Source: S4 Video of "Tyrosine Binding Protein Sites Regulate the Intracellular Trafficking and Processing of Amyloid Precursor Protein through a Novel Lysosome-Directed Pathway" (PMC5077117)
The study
The authors mutate tyrosines and a serine in the cytoplasmic tail of APP, or treat cells with drugs acting on protein kinase C, and follow APP from the Golgi in live SN56 cells (mouse septal neuron x neuroblastoma hybrid line, differentiated, 37 °C).

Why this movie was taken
It shows one tyrosine mutant, Y743A; companion movies show wild type and other mutants. A shortened APP (last 112 amino acids) carrying Y743A is fused to photoactivatable GFP (green; dim until hit by 405 nm light). Red is LAMP1-mRFP, the lysosome marker; blue is GalT-CFP, the Golgi marker. White circles mark the initial photoactivation regions over the Golgi. Activation alternates with imaging for 15 min (label "Photoactivating"), then a chase is imaged every 30 s (last frame labelled "No photoactivation"). Confocal, single panel, 1 µm optical sections. Scale bar 5 µm. No clock is printed; total duration is not stated.

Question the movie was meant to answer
Where does Y743A APP activated in the Golgi appear over time, and does it overlap with LAMP1 compartments?

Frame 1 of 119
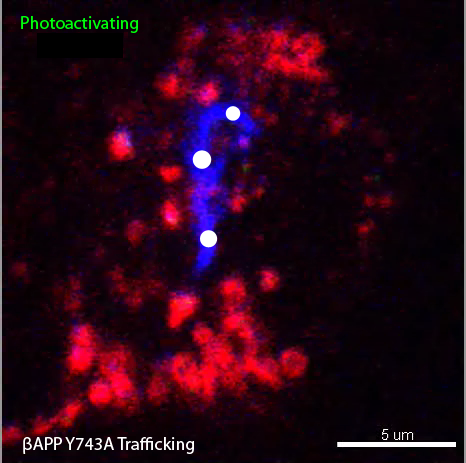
In this SN56 cell, newly made membrane cargo passes through the Golgi and is sorted at its trans face toward the plasma membrane, endosomes or lysosomes. GalT-CFP shows the Golgi as one elongated, hooked ribbon. LAMP1-mRFP marks lysosomes, and probably some late endosomes, which cluster densely beyond both ends of the ribbon, with scattered ones alongside it. A file of them at the cell's edge probably runs into a neurite. A few of these organelles look ring-like, as expected for a protein of the limiting membrane.

APP spans the membrane once, and its cytoplasmic tail carries tyrosine signals read by adaptors. By numbering, Y743 is probably the last tyrosine of the YENPTY motif, known from other work to bind endocytic and PTB-domain adaptors [PMC7671991]. Knocking down AP-3 reduces APP's Golgi-to-lysosome transport [PMC4237969], but which tail signal AP-3 would read is unsettled: a two-hybrid test found no binding of the APP tail to AP-3's µ3 subunit [PMC9352552]. The other tyrosine motif, YTSI, is described as a basolateral and endocytic signal [PMC7671991]. The experiment asks whether losing Y743 changes where Golgi-derived APP goes.

Activation is only beginning. Almost no paGFP signal is visible apart from faint specks away from the Golgi, too weak to call cargo, although the circles hide the Golgi beneath them. The dim construct may already be anywhere, including lysosomes. LAMP1 compartments show no clear APP signal yet, so this is the baseline for later arrival.

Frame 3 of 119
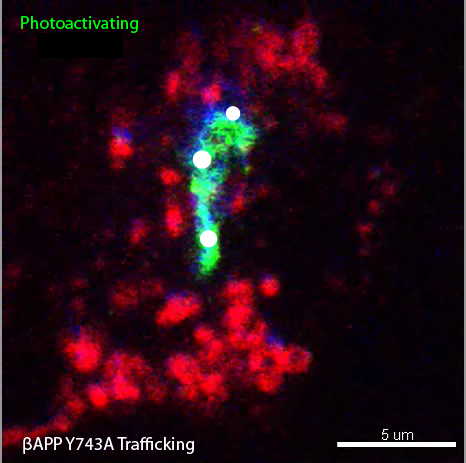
The Golgi now holds a bright pool of Y743A APP, so this mutant does reach the Golgi and can be followed from there. Most of the paGFP rise came by the previous frame, and it strengthened in this one. The signal extends well beyond the three activation circles along the ribbon, probably because activated APP diffuses laterally through connected cisternae, although stray 405 nm light could contribute.

APP and GalT-CFP overlap along the stalk but not perfectly: APP fills the inside of the hook and the ribbon's far tip, while GalT alone marks the hook's outer side. That could reflect APP in adjoining trans-Golgi network membranes, where cargo is sorted, or simply uneven activation. CFP bleaching by the 405 nm light may exaggerate the difference.

Nearly all LAMP1 compartments still lack APP, even as they shift and regroup. A speck in the cluster beyond the hook and another beside the ribbon, already faintly present at baseline, are too small to call delivery.

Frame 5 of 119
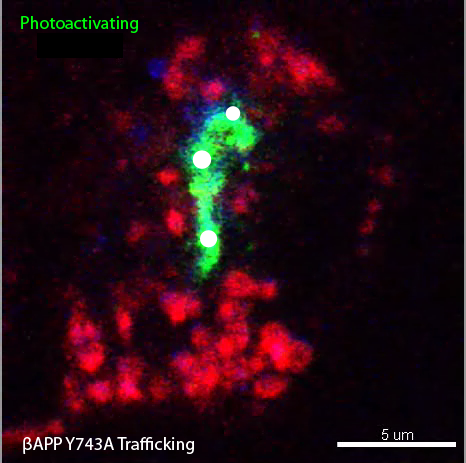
The Golgi pool of Y743A APP keeps building, most visibly along the stalk, where paGFP now outshines GalT-CFP. Each round of activation probably converts more APP, and activated molecules diffuse through the connected membranes, filling in the stalk between the circles. CFP bleaching could exaggerate the shift. Any export is still too small to dent this growing pool.

The speck just outside the hook stays in place and is now brighter and more compact, without clear LAMP1. It could be a small post-Golgi carrier or a bit of Golgi membrane, but because it was there early, it need not be a new departure. A fainter speck beside the stalk appears only in this frame.

LAMP1 organelles remain mobile: one beside the ribbon seems to move about 2 µm toward the cluster beyond the hook in the first step, probably along microtubules, and the large cluster beyond the stalk regroups. They still lack convincing APP, so lysosomal delivery is not yet detectable.

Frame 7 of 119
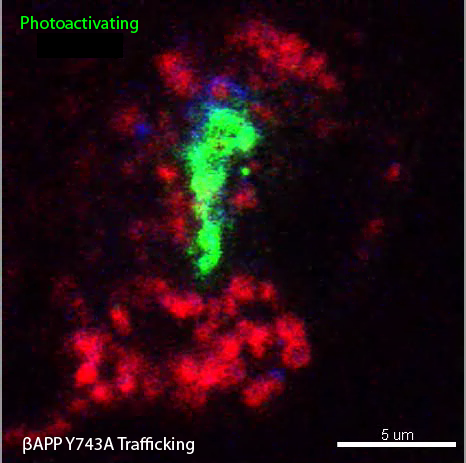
Y743A APP continues to accumulate in the Golgi faster than it visibly leaves. With the circles gone, the membranes beneath them prove to be APP-filled, and the hook's interior has become more continuous. The middle of the stalk is now dimmer than the segments on either side, so my earlier idea of steady filling there was too simple. That stretch may be a thin bridge that limits exchange, or it may have shifted partly out of the optical section.

A GalT-rich patch capping the hook, around a LAMP1 organelle, stays nearly free of APP. CFP bleaching cannot explain missing APP, so this membrane is probably poorly connected to the activated pool or holds little APP.

The speck outside the hook is brighter but has hardly moved, behaving more like a tethered carrier or Golgi fragment than cargo in transit. The one in the LAMP1 cluster beyond the hook is gone. LAMP1 organelles keep rearranging on both sides, still without convincing APP.

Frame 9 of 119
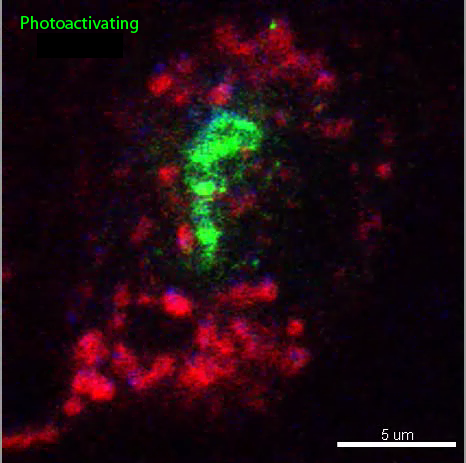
The Golgi's Y743A APP pool changes abruptly in the last step, after a step in which it barely moved. APP now sits in separate bright patches along the stalk, and the middle bridge and far tip have dimmed. The hook thins to a band and rim. LAMP1 organelles in both clusters and the neurite file, and the GalT cap, change in the same step, so a focus shift or a longer time gap is likely. The APP loss therefore cannot be read as export alone.

Still, this is the first frame with several APP puncta away from the ribbon: one at the edge of the LAMP1 cluster beyond the hook, one off the stalk's far end, and a diffuse scatter around the Golgi. Some are probably post-Golgi carriers, though none was seen budding. The long-lived speck outside the hook is no longer at its position; it may have moved or left the section.

The punctum in the LAMP1 cluster and a faint mixed signal beside the hook are candidates for lysosomal overlap, but need to persist. Most LAMP1 compartments remain without clear APP.

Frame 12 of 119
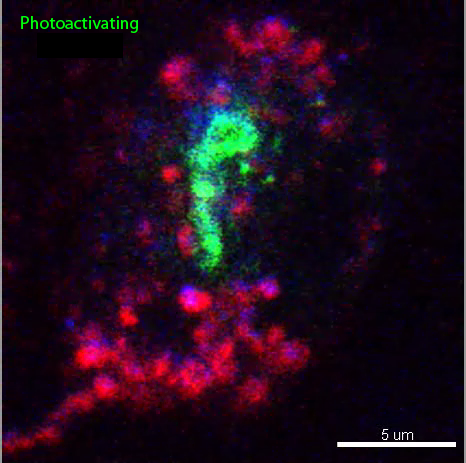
Y743A APP remains mostly in the Golgi, while small APP-bearing structures appear and disappear around it. The stalk is again nearly continuous, including its dim middle bridge and far tip, which supports a section shift over export as the cause of the earlier gaps. GalT-CFP jumps several-fold between two successive frames, and over LAMP1 organelles and empty background too, so this is a change in detection rather than new or recovered Golgi enzyme. The CFP loss seen before the jump therefore still stands as probable bleaching, and GalT brightness cannot be compared across this step.

The APP punctum at the LAMP1 cluster beyond the hook lasts one more frame, then fades, and those off the stalk's end disperse. Two others now lie just inside the hook's bend, probably carriers or Golgi fragments. Such brief signals do not establish delivery; a tiny mixed spot beside the upper cluster is still only a candidate.

LAMP1 organelles now form a more continuous file from the lower cluster into the probable neurite, still without clear APP.

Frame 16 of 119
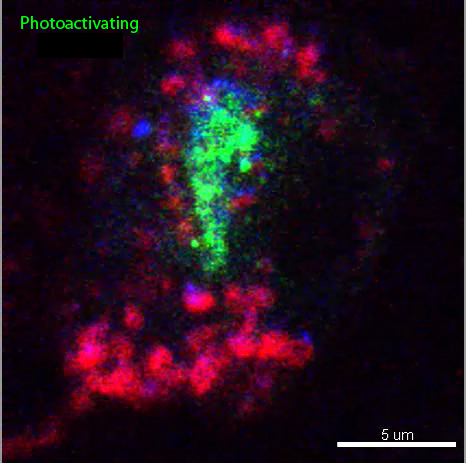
The Golgi now appears to release an APP carrier, the best candidate for export so far. Near the stalk's far end, Y743A APP forms a side bulge, which becomes a knob and then, in this frame, a separate round punctum. Budding from trans-Golgi membrane is the likely reading, though a Golgi fragment or a structure entering the section could look the same.

The LAMP1 organelle beside it takes on a weak mixed signal in the last two frames. That may be early APP arrival, or simply overlap within a 1 µm section. A pale spot in the GalT cap and a mixed speck outside the hook are new and equally unproven.

Of the two puncta inside the hook's bend, one persists throughout and the other until the last step, so they were less transient than I implied. The hook loses its outline and becomes a broad, granular patch, probably through remodelling or tilting of the ribbon. Most LAMP1 organelles, including the regrouping lower cluster, still lack clear APP.

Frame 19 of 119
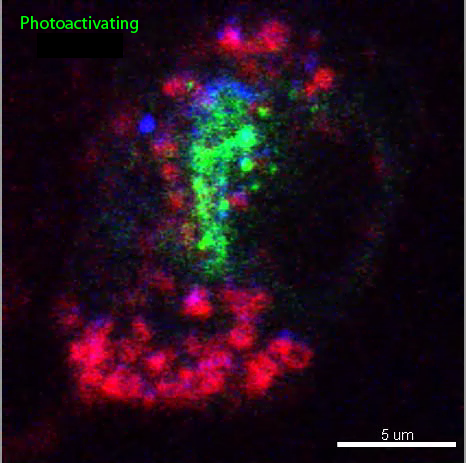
The apparent carrier near the Golgi's far end does not travel away: its APP punctum lingers, weakens and spreads, then gives way to a bright corner of the stalk. It may have rejoined the ribbon or left the section, so my budding reading is weaker. The LAMP1 organelle beside it keeps a patchy mixed signal throughout, now the most persistent candidate for APP arrival, although Golgi haze still overlaps it.

The pale spot in the GalT cap stays put for one step, then appears to shift almost 1 µm outward, to sit against a LAMP1 organelle. If this is one structure, it may be a carrier approaching a lysosome; contact is not fusion. More APP puncta now lie beside the hook and stalk, while a knob formed on the stalk's other side remains close to it.

APP dims in the hook's upper part, leaving a bright diagonal band. The neurite's LAMP1 file fades too, so some focus change is possible. Most lysosomes still lack clear APP.

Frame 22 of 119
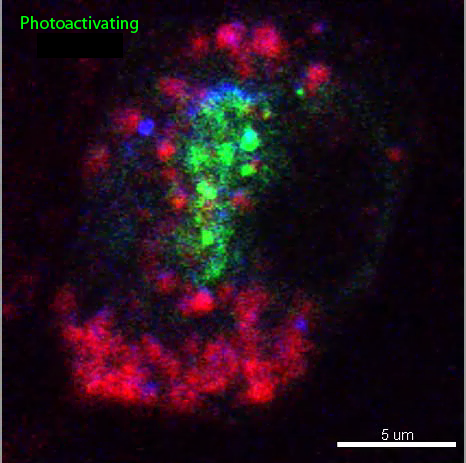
The Golgi now concentrates Y743A APP into discrete patches. The hook's diagonal band breaks up stepwise into three bright bodies, and the stalk keeps a compact bright domain near its far end while its middle thins. APP may be gathering into trans-Golgi sorting domains or vesicular-tubular structures, though ribbon tilt could also break up the outline. The two bright bodies at the hook's inner bend stay close to the Golgi, so they are not obviously departing carriers.

The mixed-signal LAMP1 organelle beside the stalk's far end fades into haze by the last two frames, which weakens my leading candidate for APP arrival. Likewise, the spot against the LAMP1 organelle near the GalT cap lasts one more frame and vanishes, without that organelle gaining visible APP. A new compact punctum beside another LAMP1 organelle beyond the hook persists for two frames, touching at most. LAMP1 signal also mixes with APP in mid-stalk, where overlap within the section is hard to exclude. The lower cluster regroups, still without clear APP.

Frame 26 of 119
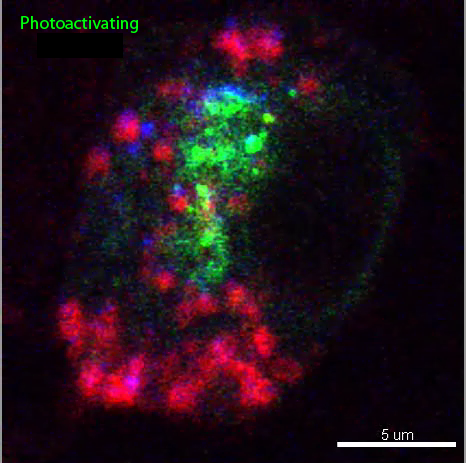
Y743A APP now overlaps LAMP1 most strongly in mid-stalk, where mixed signal brightens over about 2 min and peaks near the end of the interval. APP may be reaching a late endosome or lysosome lodged against the Golgi, although bright Golgi membrane crosses the same spot and overlap within the 1 µm section is hard to exclude. The small APP body outside the hook also carries clear LAMP1 signal, about two to three times that around it, and lies free of the Golgi haze, which makes it the cleaner candidate for APP in a late endosome or lysosome. The punctum near the LAMP1 organelle beyond the hook persists, without visible fusion.

About 60% of the visible APP signal is still in the bright Golgi area, and its sorting into patches looks partly reversible: two of the hook's three bright bodies blend back into a granular field, while the stalk's lower end opens briefly into an APP-rimmed loop, then partly fills. Of the two bodies at the inner bend, the lower one shrinks, stretches and is lost; the upper one stays and carries GalT-CFP, which favours a Golgi fragment over a carrier.

The lower LAMP1 carpet breaks into separate clumps, still without clear APP. A fine APP haze is brightening across the cytoplasm, and a rim beyond the dark, probably nuclear, area is now clearly above background; both could be ER or small carriers.

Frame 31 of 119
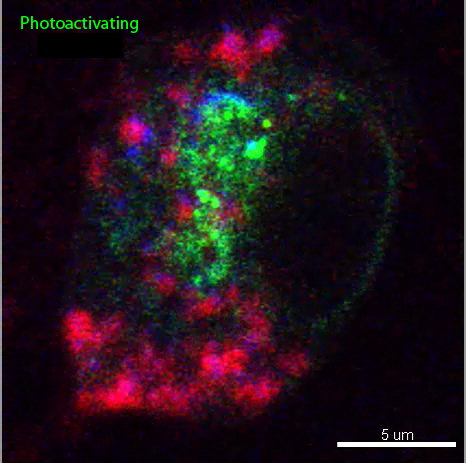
Y743A APP is spreading out of the Golgi into the rest of the cytoplasm even as activation continues. A fine APP haze has built up steadily since early activation, while the nuclear interior stays almost dark, so the haze is probably membrane-bound APP in ER or small carriers rather than freed tail with its paGFP, which would probably enter the nucleus. The far rim is more continuous, follows the nucleus, and has faint APP haze outside it, which favours nuclear envelope and ER over the cell surface. Retrograde transport could supply this, or 405 nm light activating APP above and below the Golgi.

The Golgi still holds a little over half of the visible signal, and the stalk's lower end reopens into an APP-rimmed loop. The opening has now persisted over several frames, making it a more durable change than before, probably a curved or fenestrated Golgi membrane. A bright knob at the loop's tip appears and then dims without a clear departing carrier.

At the hook's inner bend, a small APP satellite separates from the GalT-bearing body, then seems to meet it again. APP and GalT now occupy different sides of that body, consistent with sorting domains in a Golgi fragment. Another punctum beside the lower hook lasts only two frames.

The APP body outside the hook keeps some LAMP1 tint, so it remains a candidate for lysosomal overlap. Mid-stalk mixing fades, favouring chance overlap there. The lower LAMP1 cluster regroups without clear APP.

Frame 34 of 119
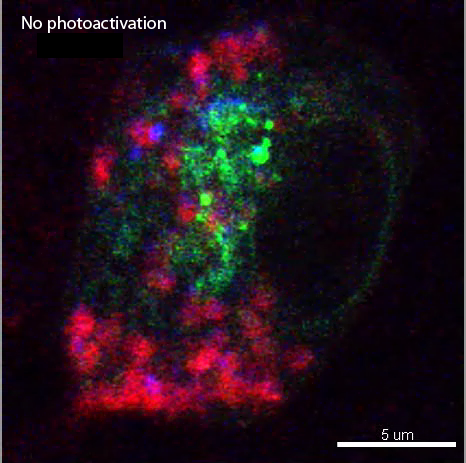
Photoactivation has now stopped, so the Golgi's Y743A APP pool is no longer deliberately replenished. From here, sustained loss can report export or turnover more directly, though bleaching and focus still matter. One chase frame is too little to measure release; about half of the visible APP is still in the bright Golgi area, with the rest spread as haze through the cytoplasm.

The loop in the lower stalk unrolls: its inner side fades first, leaving a curved band, consistent with Golgi membrane remodelling. Higher up, several bright bodies resolve into one round body next to a LAMP1 organelle. An APP punctum on the stalk's nuclear side persists for three frames, then shrinks. It is a possible carrier, but its origin is unclear.

The APP satellite at the inner bend stays attached to the GalT-bearing body. The APP body outside the hook loses most of its LAMP1 tint, weakening the best lysosomal candidate. LAMP1 organelles regroup at both ends, one clump separating from the upper cluster, still without convincing APP delivery.

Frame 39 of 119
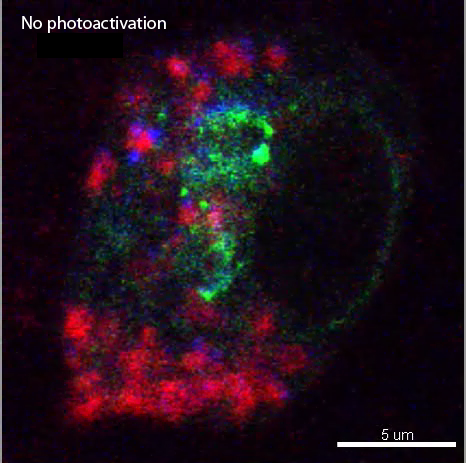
Without further activation, the Golgi keeps most of what it held but has begun to lose Y743A APP after about 2.5 min of chase at the stated 30 s interval. The bright Golgi signal falls by roughly a quarter since activation ended, and the cell's total by about a sixth, so part of the loss is dispersal and part is release, turnover or bleaching. The pool also redistributes. In the hook, interior bodies fade while a rim extends to the small APP body outside the hook and, with the GalT-bearing body just below, nearly encloses an APP-poor centre. The GalT-bearing body keeps its own satellite only as a lobe. In the stalk, a punctum at the lower end becomes continuous with the curved band, making a bright tip. These changes suggest ribbon remodelling, and the body outside the hook now looks more like a swelling on a Golgi tubule than a free lysosome.

Beside the mid-stalk LAMP1 organelle, the round APP body persists, then shrinks as a second punctum settles nearby. The two may be related, but no split is visible.

LAMP1 organelles regroup into a lower carpet and separate upper clumps. A mixed spot in the upper cluster is brief, so delivery remains unproven. Faint LAMP1 signal briefly lies outside the APP rim around the nucleus, favouring nuclear envelope/ER over plasma membrane there.

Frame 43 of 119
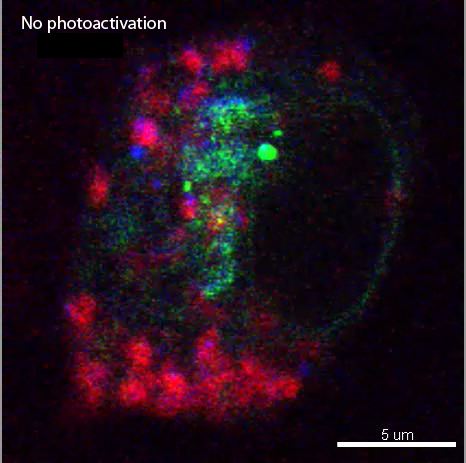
The Golgi ribbon now seems to lose bright Y743A APP domains while releasing or uncovering small ones, over about 2 min of chase. At the hook, the APP rim thins to a fine thread and then breaks, leaving the small body at its tip as a satellite above the rounded GalT-bearing body. Fission of the thread is likely, since it is visible for two frames before it goes, though a link could lie outside the section. This satellite is the APP body that lay outside the hook before, now without LAMP1 tint, so it probably stayed with the Golgi rather than reaching a lysosome. In the stalk, the bright tip condenses into a round punctum, then vanishes, and several puncta flank the stalk, including one on its nuclear side that brightens for a single frame. These may be carriers leaving, but no path is traceable. The stalk's APP dims relative to GalT, which fits some export.

The LAMP1-positive mid-stalk area regains a mixed APP signal, a candidate only, since Golgi membrane overlaps it. Another APP punctum, between the hook and the upper lysosomes, brightens briefly and is lost without visible fusion. A LAMP1 organelle sits at the far rim in the last two frames, confirming that cytoplasm lies there. The lower LAMP1 clumps still lack clear APP.

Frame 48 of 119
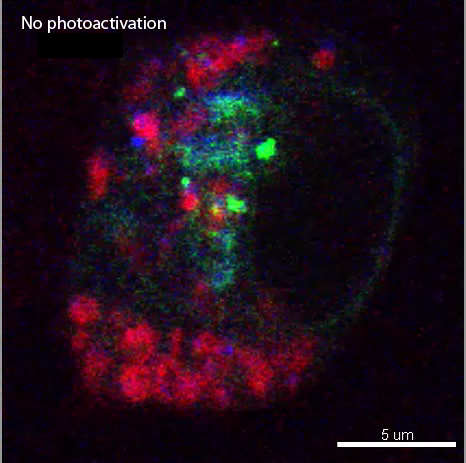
The Golgi's Y743A APP is shifting from diffuse ribbon signal into small, bright bodies over about 2.5 min of chase. On the stalk's nuclear side, an APP body appears in the first step, condenses, then enlarges and elongates without leaving. It probably forms by concentration of APP in a trans-Golgi domain, although entry into the section is possible. Meanwhile APP weakens along the lower stalk and its curved tip while GalT-CFP stays, fitting local redistribution or export better than a simple focus shift.

At the inner bend, the satellite freed from the hook's rim stays close, fades and is lost as the GalT-bearing body lengthens toward it, so it may have joined that body instead of leaving as a carrier.

The mixed APP-LAMP1 spot in mid-stalk now persists throughout, flaring one frame before the end, making it a stronger candidate, though Golgi still overlaps it. An APP punctum next to the neighbouring LAMP1 organelle touches it without visible fusion. Another appears between the hook and the upper lysosomes, which coalesce into a band. Most LAMP1 compartments still lack clear APP.

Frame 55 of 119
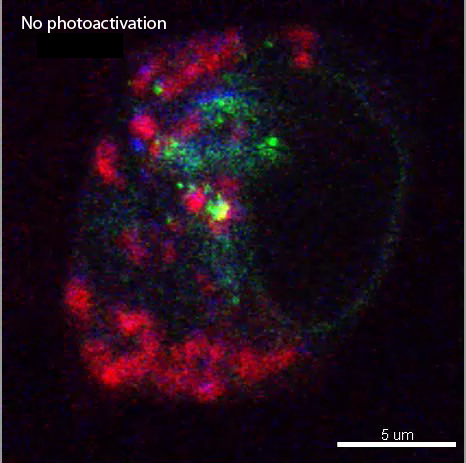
The LAMP1-positive area in mid-stalk now gives the strongest evidence yet for Y743A APP reaching a lysosome or late endosome, over about 3.5 min of chase. The APP body on the stalk's nuclear side holds for one step, then shrinks almost to nothing within 30 s while the mixed spot weakens and elongates. A minute later a bright APP body stands over the LAMP1 signal, and it stays and enlarges. In most of these frames the LAMP1 signal at its centre is about twice that around it, and equally bright APP bodies elsewhere show little, so the overlap is not spill-over from paGFP; it is strongest on one side. The nuclear-side body may have moved the intervening 0.8 µm and docked or fused, but it is not visible on the way. Local accumulation, or close apposition within the section, remains possible.

At the inner bend, the GalT-bearing body stays compact, then breaks into smaller APP puncta and haze, probably by fragmentation or tilt. The lower stalk loses APP and, by the end, GalT too, so export alone cannot explain it.

A small APP punctum near the upper lysosomes ends at their edge with a slight LAMP1 tint. The lower lysosomes crowd into a belt, still without clear APP, so any arrival is confined to a few compartments.

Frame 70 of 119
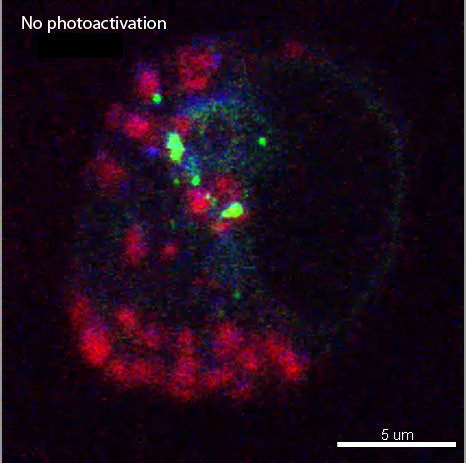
The Golgi is sorting its remaining Y743A APP into a few dense bodies as the diffuse ribbon pool empties, over about 7.5 min of chase. At the hook's outer bend, patchy APP flickers, gathers into an irregular cluster, then compacts into a very bright, elongated body. With activation over, this rise must come from APP concentrating there or moving into the section, probably in a trans-Golgi or endosomal domain. The stalk and hook lose APP while some GalT-CFP remains, so export or redistribution now fits better than my last note allowed for the stalk.

The mid-stalk APP body stays at its LAMP1 site throughout, becoming compact, then lobed, with a recurring mixed signal. This persistence strengthens the case for APP in a lysosome or late endosome, though it could still be tightly apposed. Small puncta between it and the new body may be carriers, but their direction is unclear.

The inner-bend fragment reduces to one punctum. The punctum at the upper lysosomes brightens without LAMP1 overlap, so it has only touched them. LAMP1 organelles at both ends break into clumps, still without clear APP.

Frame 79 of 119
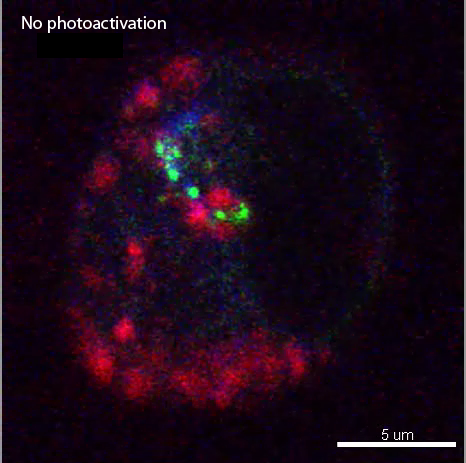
Y743A APP's two dense bodies now break into smaller ones over about 4.5 min of chase. The mid-stalk body splits into linked lobes early, stays dumbbell-like, then ends as a punctum beside a dimmer, granular cluster. The outer-bend body changes later, loosening into a lumpy patch and finally a group of small puncta. Their pale mixed signal with GalT favours Golgi or trans-Golgi membrane there. Tubule fission could produce both patterns, although tilt might reveal separate pieces already present.

The mid-stalk APP loses its LAMP1 overlap abruptly, in the same 30 s step in which it splits into lobes, and the LAMP1 organelles then lie around it. APP may have separated from a LAMP1 compartment it had shared, or two organelles stacked within the section may have slid apart. The second reading would make the earlier overlap apposition, but that overlap had recurred in most frames for about 12 min, so the case for APP in a late endosome or lysosome is weakened rather than closed.

One punctum stays between the two groups throughout, more like a tethered body than a moving carrier. The puncta near the upper lysosomes and the nucleus vanish without visible fusion. Lower-stalk APP and GalT both fade, while the lower lysosomes merge into a blurred band, so focus probably contributes.

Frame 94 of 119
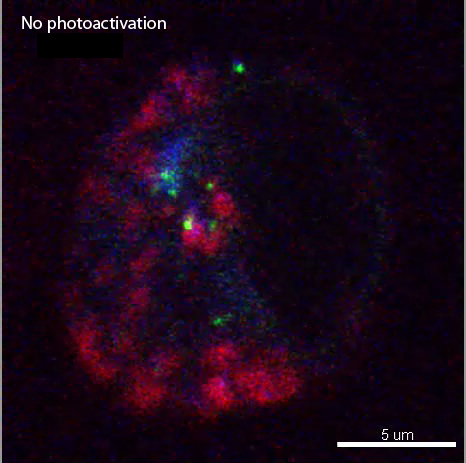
The dense bodies of Y743A APP now disperse, and one of them comes up against a LAMP1 organelle, over about 7.5 min of chase. The linked lobes at mid-stalk persist at first, then collapse to a weak mixed haze, leaving one dim punctum. Carrier departure, a focus change or cleavage could each explain so abrupt a loss: in wild-type APP, γ-secretase at lysosomes is proposed to free the tail with its paGFP into the cytoplasm [PMC4237969]. Acid quenching is not the first suspect, because the tag faces the cytosol until the membrane buds into the organelle's interior.

The outer-bend puncta fade more gradually into the GalT-bearing Golgi. The punctum I called tethered closes on the adjacent LAMP1 organelle, briefly becomes lobed, and ends at its edge with a mixed tint. It is the best current candidate for docking or arrival, but the neighbourhood shifts with it and no fusion is visible.

A faint APP speck above the lower lysosomes brightens, then becomes a short, elongated structure, possibly a tubular carrier. A bright punctum appears beyond the upper lysosomes in the last two frames with no earlier track, so it probably entered the section. Most LAMP1 compartments, now less distinct along the cell's side, remain without clear APP.

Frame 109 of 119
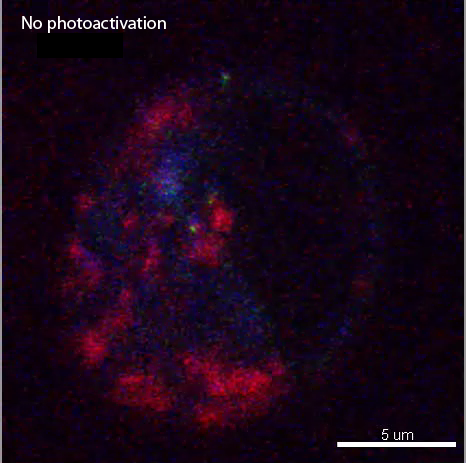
The cell has now lost nearly all its visible Y743A APP from the Golgi and from the bodies around it, over about 7.5 min of chase. The punctum at the mid-stalk LAMP1 organelle stays bright for about 2.5 min, then stretches, dims and almost disappears; a weak speck remains at the edge. It first loses its mixed tint, then briefly regains some, so docking remains plausible but fusion is unproven. Delivery followed by γ-cleavage, which frees the tagged tail, or by degradation would look like this, but so would bleaching, departure or movement out of the section. LAMP1 signal falls by only about a quarter while bright APP nearly vanishes, so focus loss or general bleaching alone is unlikely to explain it, although GalT-CFP also dims.

The outer-bend puncta flicker out. The elongated structure above the lower lysosomes does not vanish at once: it rounds up and fades over about 1.5 min, and a similar faint speck then appears farther along the upper edge of those lysosomes, ending almost 3 µm away. If these are one structure, it is the movie's best candidate for a moving APP carrier, but it drops out in several frames and never overlaps LAMP1.

The punctum beyond the upper lysosomes stays bright for about 6 min, drifts inward by less than 1 µm, then fades without LAMP1 overlap. LAMP1 organelles along the cell's side sharpen again, and small ones appear in the far perinuclear rim, without clear APP.

